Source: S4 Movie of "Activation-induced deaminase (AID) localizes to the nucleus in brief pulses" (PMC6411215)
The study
The authors use time-lapse imaging of single living human cells to follow where activation-induced deaminase (AID), a DNA-mutating enzyme that diversifies immunoglobulin genes, is located over time. AID acts in the nucleus, but earlier work, mostly on cell populations and fixed cells, found it mainly in the cytoplasm.

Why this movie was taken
The authors first filmed HT1080 fibrosarcoma cells, then turned to a B cell line. Ramos is a human Burkitt lymphoma line that also expresses its own AID. Cells were transduced with lentivirus to express AID tagged with mCherry and sorted for mCherry; no drug treatment is mentioned. Single panel, shown in greyscale; brightness reports AID-mCherry. There is no separate nuclear marker. DeltaVision microscope, 37°C, 5% CO2, on array slides that limit but do not prevent tumbling. 16 time points, 15 min apart, stated as 4 h in total; the file repeats frames. No printed clock or scale bar.

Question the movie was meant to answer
How is AID-mCherry distributed between nucleus and cytoplasm in individual living B cells, and does this change over time?

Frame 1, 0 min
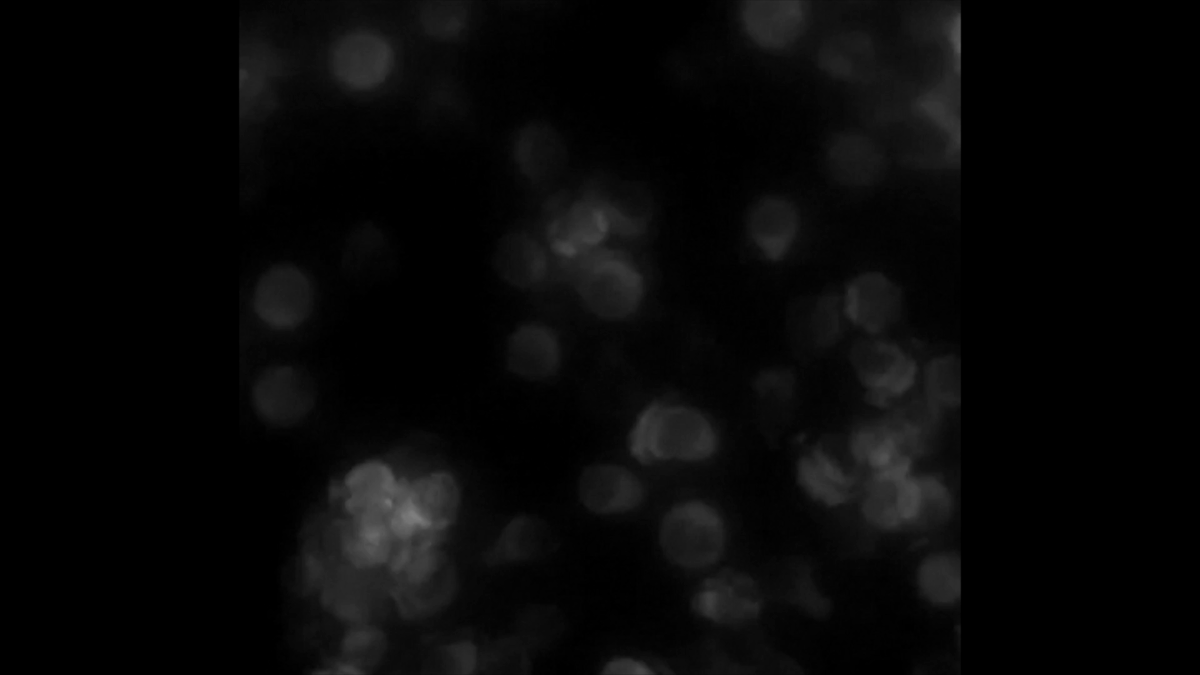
Ramos cells are germinal-centre-type B lymphoma cells that constantly deaminate their own immunoglobulin genes with AID, so each must admit enough of this mutator to the nucleus while protecting the rest of its genome. Earlier work shows that AID shuttles: it enters the nucleus by import, leaves through its C-terminal export signal via CRM1, is held in the cytoplasm by binding partners, and is degraded faster in the nucleus. The AID-mCherry pattern in a cell is therefore a balance of these rates, and filming asks whether that balance is steady or shifts within single cells.

At the start, many cells hold AID mainly in the cytoplasm. Several single cells and a touching pair show a brighter rim or crescent around a dimmer round centre, probably the large nucleus that leaves a lymphocyte only a thin, often lopsided, cytoplasm. Other cells glow almost evenly, which could mean nuclear AID near cytoplasmic levels, or simply cytoplasm above and below the nucleus in a blurred, out-of-focus cell. Total signal also differs between cells, probably partly from unequal transgene expression. Ramos cells often aggregate, and here the clumps look brightest partly because cells overlap, so isolated cells are the better readout. No cell shows a clearly AID-enriched nucleus yet.

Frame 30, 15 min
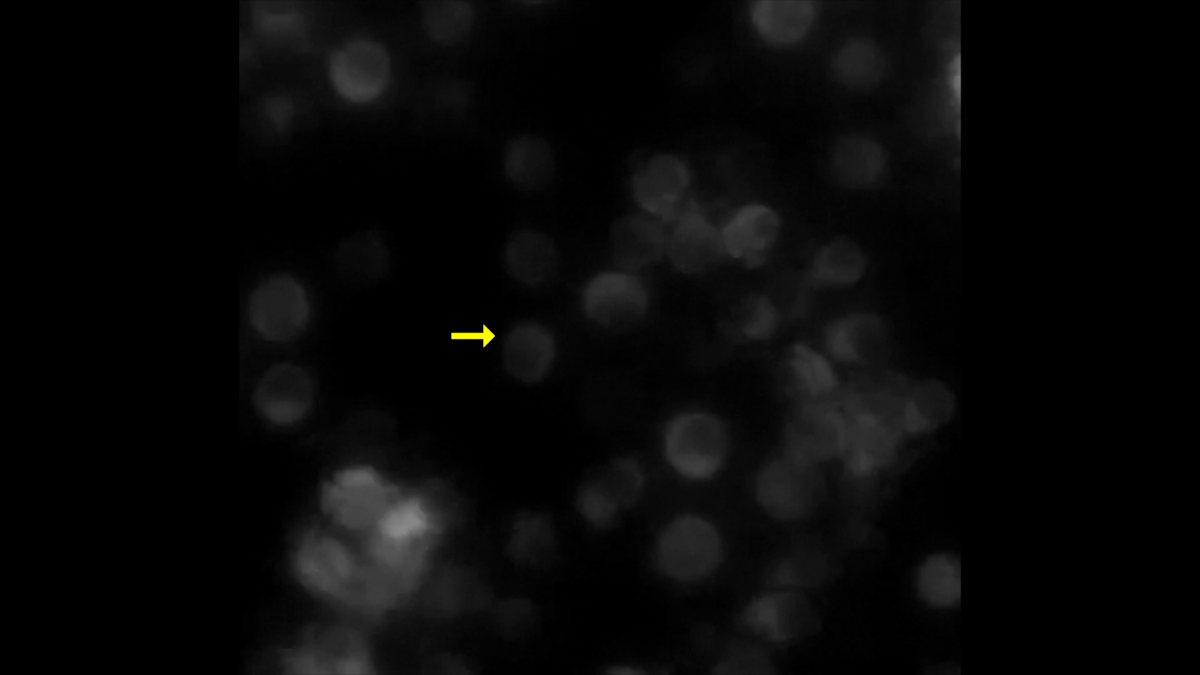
The Ramos cells rearrange faster than they are sampled, while most AID readouts still fit cytoplasmic retention. The loose central group has spread into separate cells, and the clump beside it has a new arrangement. These cells are weakly adherent, so drift and tumbling probably explain most of this.

AID patterns also change, but in opposite directions. Two cells that glowed evenly, a bright isolated one and the lower of a vertically stacked pair, now show a crescent beside a dimmer, probably nuclear, region, while another that had a rim looks more even. Tumbling explains this easily: a lopsided cytoplasm looks like a crescent from the side and like an even disc end-on. Real export or import within 15 minutes is possible, but one step cannot separate the two.

The cell the authors mark with an arrow stays dim, with a faint rim and no nuclear enrichment, giving a baseline. The earlier "touching pair" is now a single round cell, so it may have been one cell moving during acquisition.

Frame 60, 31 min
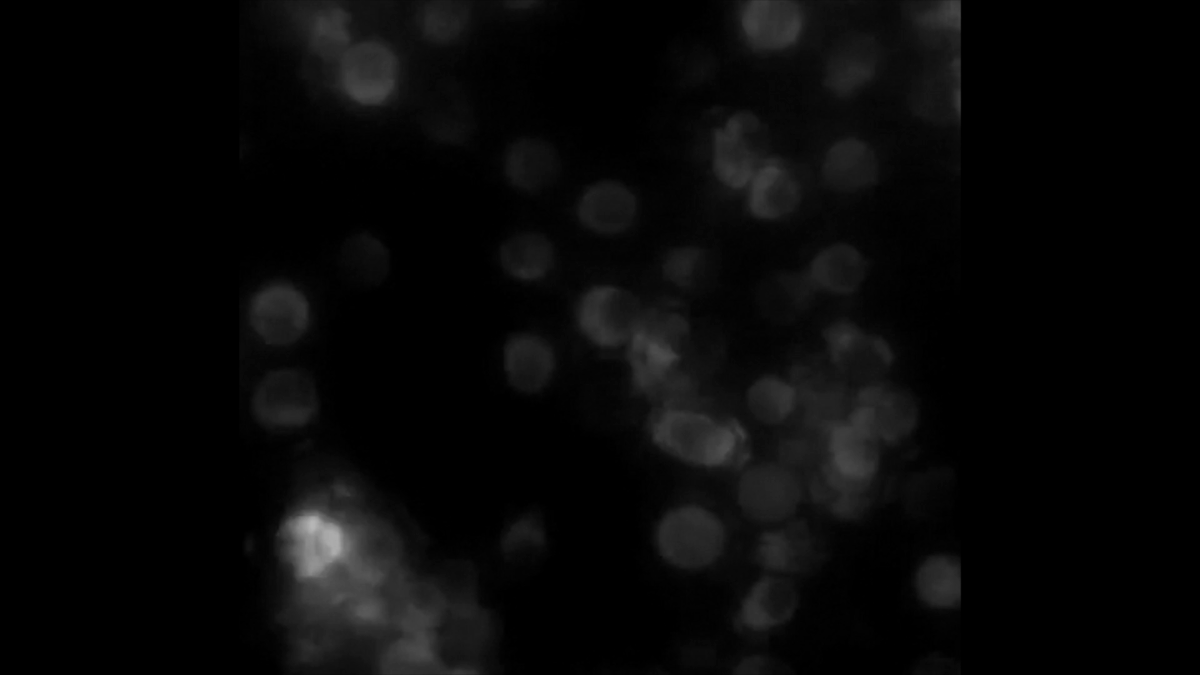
AID stays mostly outside the nucleus in cells whose compartments can be told apart, and the changes this interval look more like whole cells turning than protein crossing the nuclear envelope. The best case is the large cell at the edge of the central group: its AID-rich crescent and its dim, probably nuclear, side both persist, but the crescent now faces another way. Import would instead be expected to fill the dim region. This strengthens the tumbling explanation, provided it is the same cell.

The marked cell has barely moved and remains dim, with a faint rim and no nuclear enrichment. In the left-hand pair, the lower cell keeps its crescent while the upper one gains a clearer rim, which either turning or modest export could produce.

The large clump has rearranged, and one very bright cell now stands out in it. With overlap and uncertain identity, that is not evidence of new AID synthesis. The bright round cell near the centre has given way to an elongated profile with several contours, probably touching cells or movement during acquisition.

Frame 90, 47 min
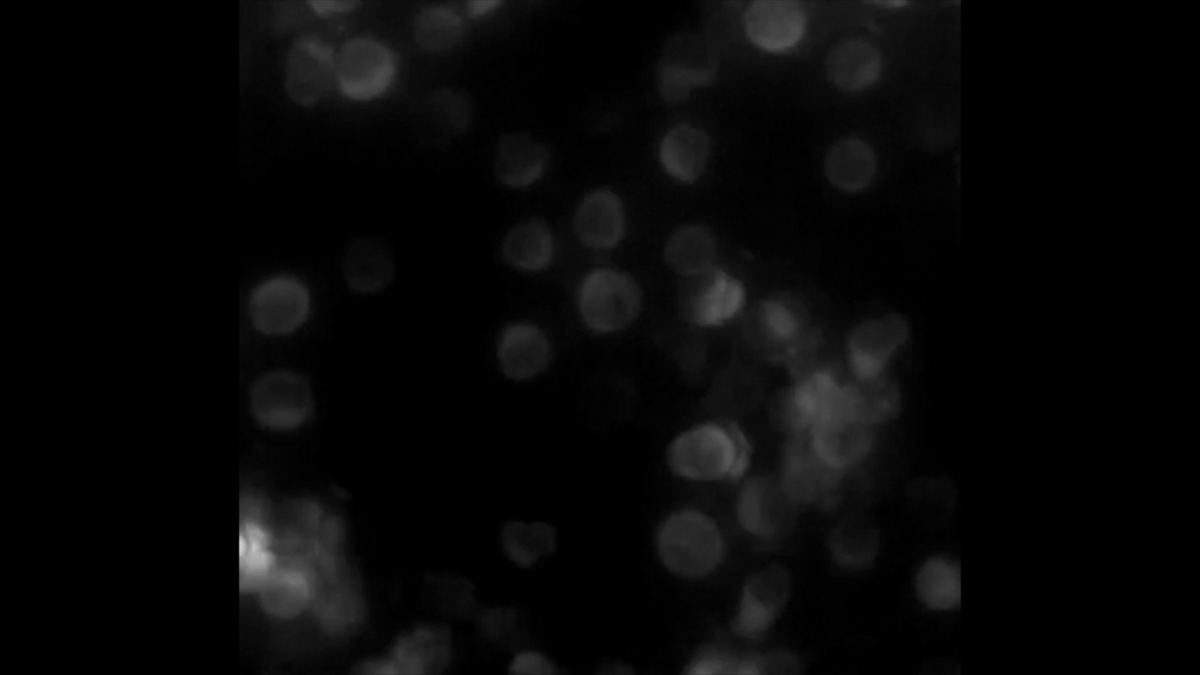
The cells still hold AID mostly in the cytoplasm, and those that stay put are the most informative. The lower cell of the left-hand pair has kept its AID-rich crescent on the same side since 15 min, next to a dim, probably nuclear, region. AID can still be shuttling here, but export and cytoplasmic retention apparently keep pace with import. The bright cell near the top-left corner shows a somewhat clearer crescent around a dimmer centre, through turning or some net export.

The marked cell, until now dim and poorly patterned, shows its first clear AID-rich crescent. It has not moved far, so this may be turning, better focus or a real fall in nuclear AID.

The large cell of the central group has a weaker contrast than before, but it is not even: AID stays richer on one side and a small dim spot remains opposite. The cell has lost its neighbours and probably rolled, so there is no need to invoke nuclear import.

Meanwhile the large left-hand clump has shifted and partly dispersed, taking its brightest cell to the field edge, while cells opposite have packed together. No nucleus is clearly AID-enriched.

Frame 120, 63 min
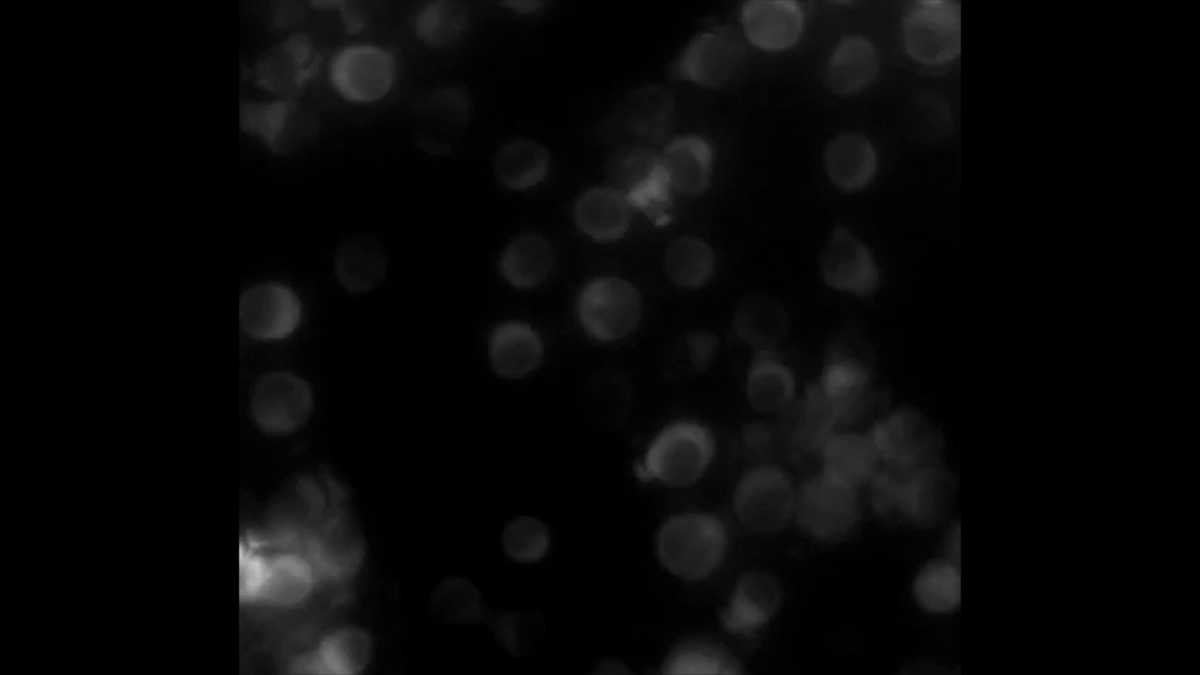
AID remains excluded from the nucleus in most of the clearest cells, and turning still explains much of the apparent change. The bright cell beside the right-hand clump, blurred into several contours at 47 min, now shows an AID-rich crescent around a sharply dimmer, probably nuclear, disc. It also carries a small protrusion, perhaps a bleb or attached fragment. The bright cell near the top-left corner keeps its dim centre while its brighter rim faces another way, as expected if the cell rolled.

In the left-hand pair, the upper cell gains a strong crescent, by rolling or net export. The lower one keeps its crescent on the side it has occupied since 15 min, only a little weaker, so its polarity lasts at least 45 minutes in a cell that does not visibly turn.

The marked cell's crescent also strengthens on the same side, leaving a clearer dim region. The large central cell again divides into an AID-rich side and a dimmer side, much as at 47 min, which fits a lopsided cytoplasm rather than nuclear AID near cytoplasmic levels. No resolvable cell shows a clearly AID-enriched nucleus.

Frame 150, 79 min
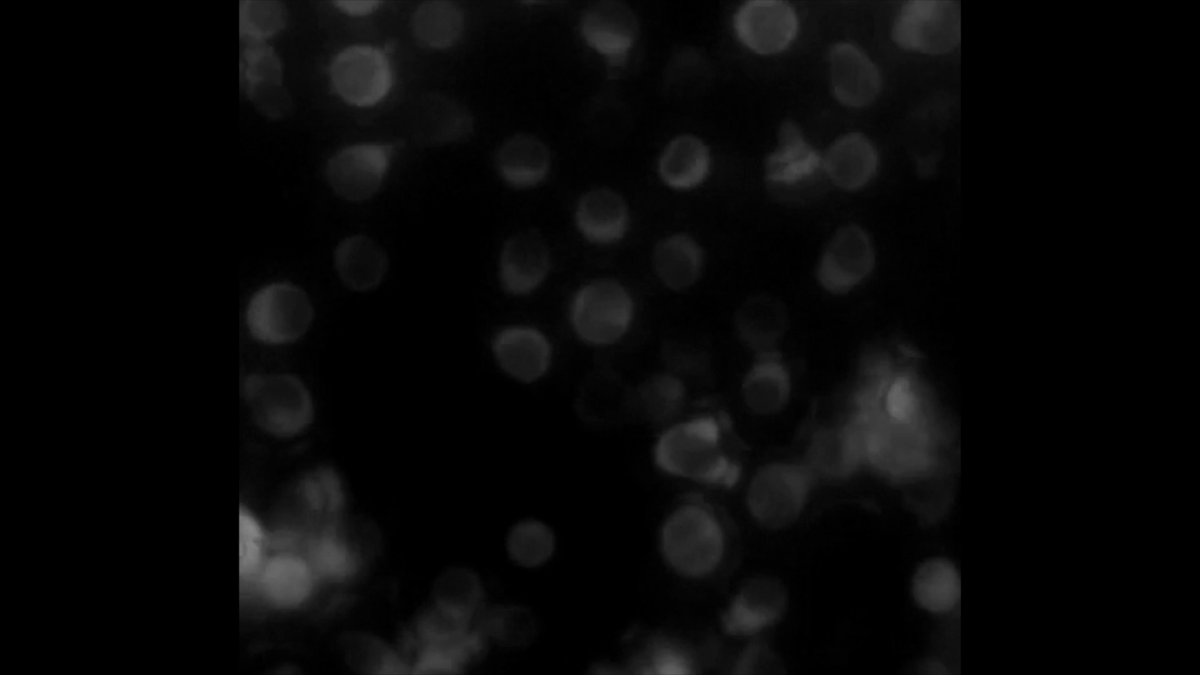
The cells still keep most AID in the cytoplasm, and this interval again favours rolling over nuclear import. In the left-hand pair, the upper cell's AID-rich crescent has switched to the opposite side while its dim, probably nuclear, region persists. The lower cell's crescent strengthens and turns slightly.

Elsewhere, several central-group cells show clearer crescents around dim discs, some facing a new way, and the marked cell keeps its crescent. The small cell beside the right-hand clump keeps its crescent on the same side, suggesting stable exclusion where a cell does not turn. The large central cell loses its single bright side and becomes patchy and more even, so it is now a weak candidate for nuclear AID near cytoplasmic levels.

A small, isolated, rounded cell in the lower part of the field loses its crescent altogether while keeping a sharp outline. AID may have equalised across its nuclear envelope, or it may be seen end-on.

The right-hand clump has packed into a denser mass, probably by cell–cell adhesion, so its brightness partly reflects overlap. The bright cell beside it is now elongated, with irregular protrusions on its other side, perhaps blebs or attached debris. No nucleus is clearly AID-enriched.

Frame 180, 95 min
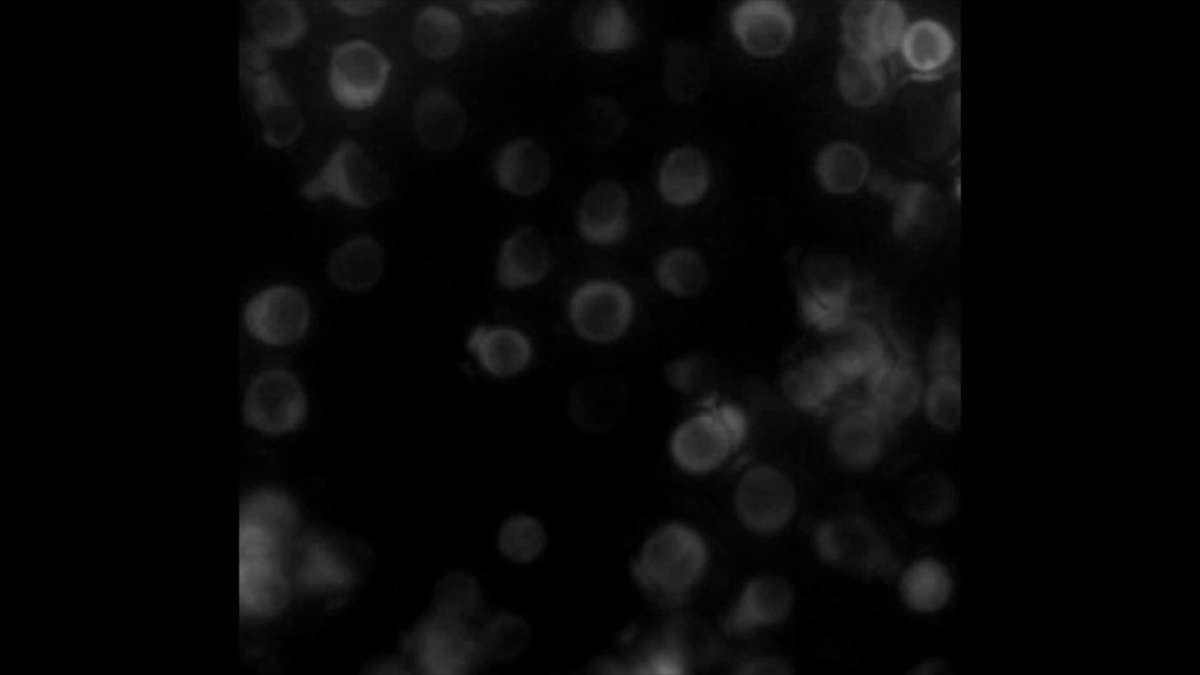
The cells still exclude most AID from their nuclei. The large central cell, patchy at 79 min, has barely moved but now shows an AID-rich ring around a dim, probably nuclear, disc. Its patchiness was therefore probably cytoplasm overlying the nucleus, though net export within one sampling step remains possible. Two bright cells near the top also change from nearly even to a crescent beside a dim disc. One central-group cell does the reverse, losing its dark centre, so the population shows no synchronous export. The small rounded cell lower in the field stays even.

Several cells are also changing shape. The cell the authors marked gains a small knob while showing an AID-rich ring around a dim disc. The cell with a tapered tail now points it the other way, with AID-rich cytoplasm extending into it. In other work Ramos cells form and lose uropods spontaneously (PMC3022012), so these are probably uropods, or else blebs.

The dense right-hand clump has loosened into distinguishable cells, so its adhesion is reversible and its earlier brightness was partly overlap. No nucleus is clearly AID-enriched.

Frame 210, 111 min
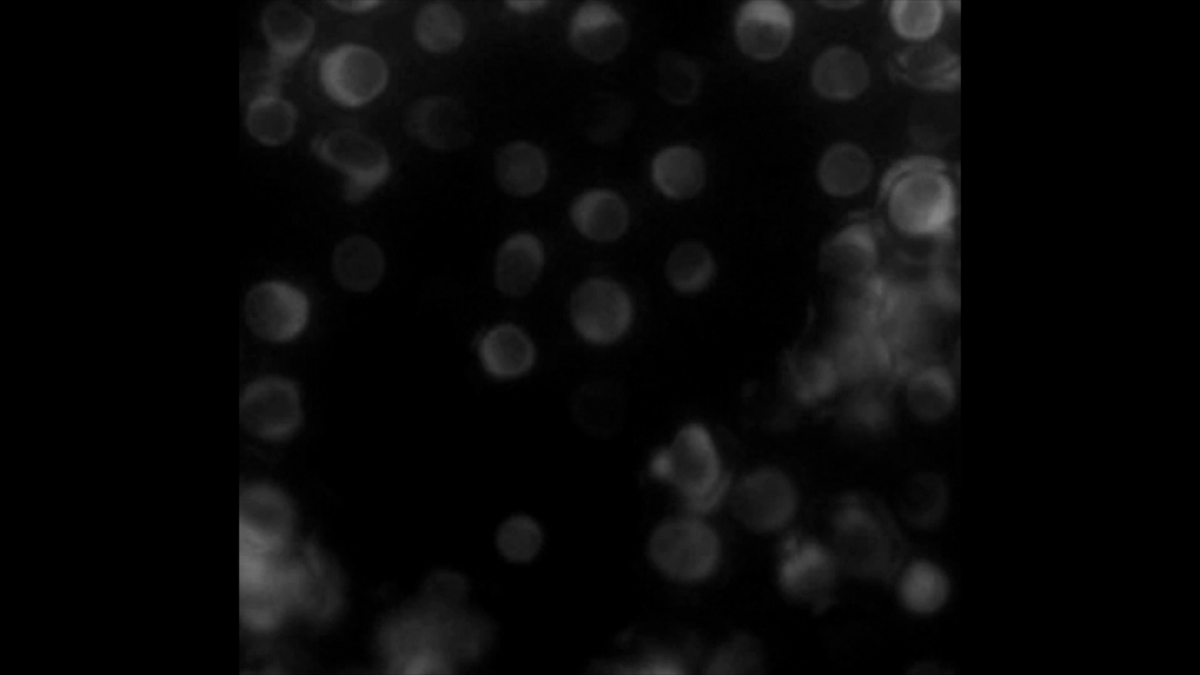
Most cells still keep AID out of the nucleus, while several nearly stationary cells become more even, so brief nuclear entry is worth considering. The dim cell beside the upper left-hand cell, one central-group cell and one near the top edge all lose a clear crescent and glow almost evenly, with outlines that stay fairly sharp. Import to near-cytoplasmic levels would do this, but so would a lopsided cytoplasm seen end-on. The large central cell loses its ring as its centre fills in, though one side stays richer in AID, so it is less even than these three.

Rolling clearly explains other changes. The upper left-hand cell keeps its dim, probably nuclear, region while its crescent switches sides, and several central-group cells do likewise. The bright top-edge cell keeps its crescent on the same side, and the marked cell keeps a dim disc as its crescent turns. These differing changes argue against a population-wide nuclear shift.

The tailed cell has swung its tail, the marked cell has nearly lost its knob, and the right-hand clump has become less distinct, with a very bright cell now beside it. No nucleus is clearly AID-enriched.

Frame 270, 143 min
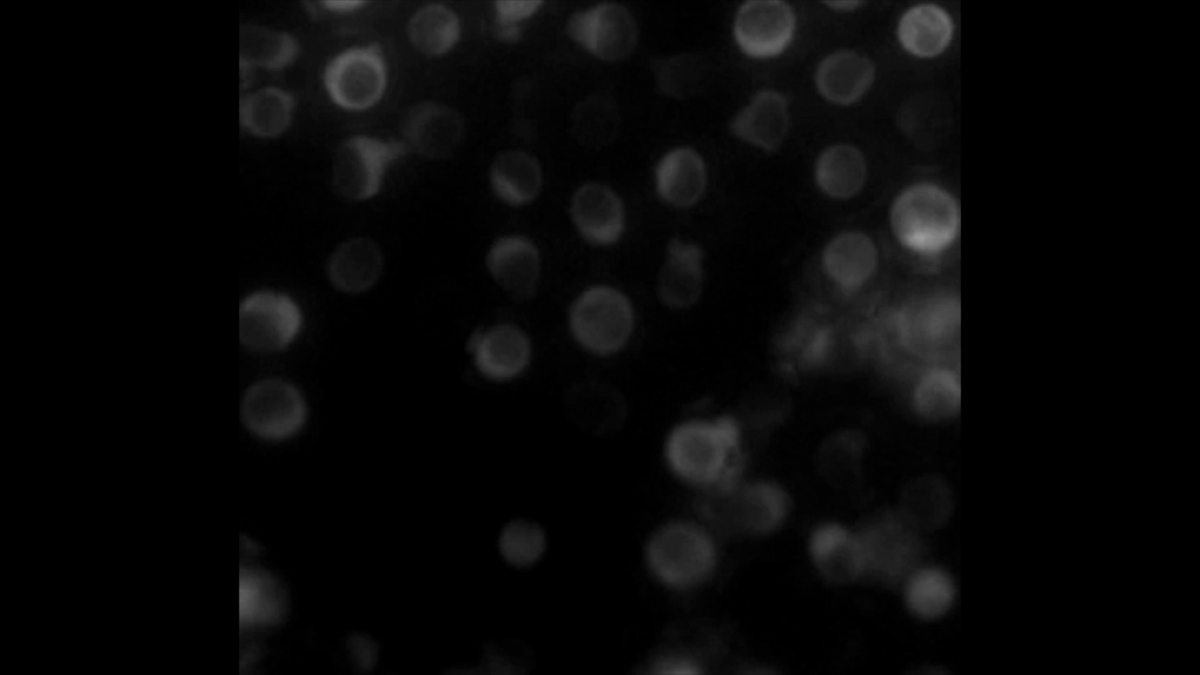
The cells still exclude AID from most resolvable nuclei, but the cell the authors marked briefly does not. At 127 min it loses its dim disc and crescent and glows almost evenly, its most uniform state so far, without moving away or losing total AID-mCherry. By 143 min the crescent and dim disc are back, on nearly the same side as before. Nuclear entry followed by CRM1 export would produce this and the return to the same side fits it, but the outline softens slightly and a cell rolling end-on and back would look the same. Any entry seen this way lasts less than about 30 minutes.

Other cells do not join in. The bright cell near the top-left corner keeps a crescent, then shows an AID-rich ring. The upper left-hand cell stays polarised while the lower weakens and recovers. The large central cell regains a lopsided ring, then becomes nearly even. The large bright cell beside the right-hand clump shows a dark disc that fills while its cap persists. The top-edge cell's crescent switches sides by rolling.

The tailed cell rounds up, then extends a tail on another side, and the marked cell regains a knob, probably through cortical contractility. The lower-left clump has largely left the field.

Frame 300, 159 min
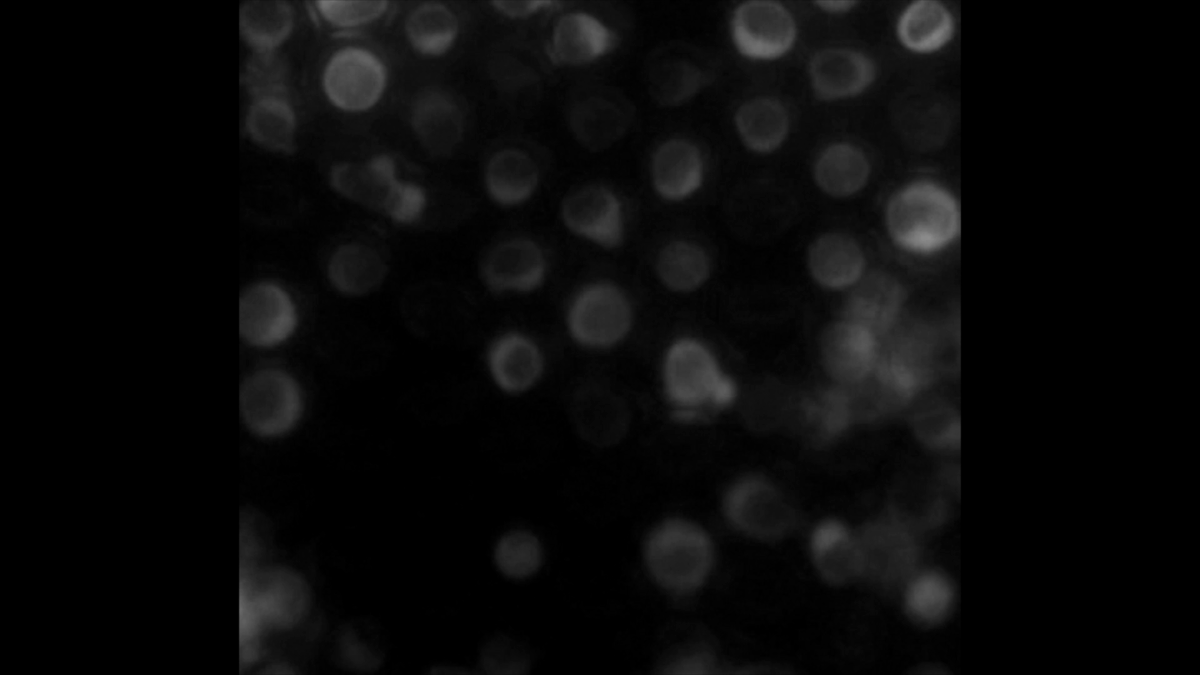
The cells still exclude AID from most resolvable nuclei, but two bright, nearly stationary cells swap patterns in opposite directions. The one near the top-left corner loses its AID-rich ring as its dim centre fills to an almost even glow. Nuclear import could produce this, as could rolling. The top-right cell, nearly even before, now shows a ring around a sharply dim, elongated, probably nuclear region. Any true shuttling is therefore unsynchronised.

The marked cell, even at 127 min, now shows one of its clearest dim discs inside an AID-rich ring, so whatever made it even has fully reversed. The large cell beside the right-hand clump keeps its AID-rich cap on about the same side, consistent with lasting cytoplasmic polarity in a cell that does not turn. The large central cell remains almost even and undecided.

Cell shape is also labile. The tailed cell becomes multilobed, with AID-rich cytoplasm filling its lobes, and a central-group cell extends a new point while other pointed or knobbed cells round up. This probably reflects reversible cortical contraction. A few bright cells left from the lower-left clump stay at the field edge.

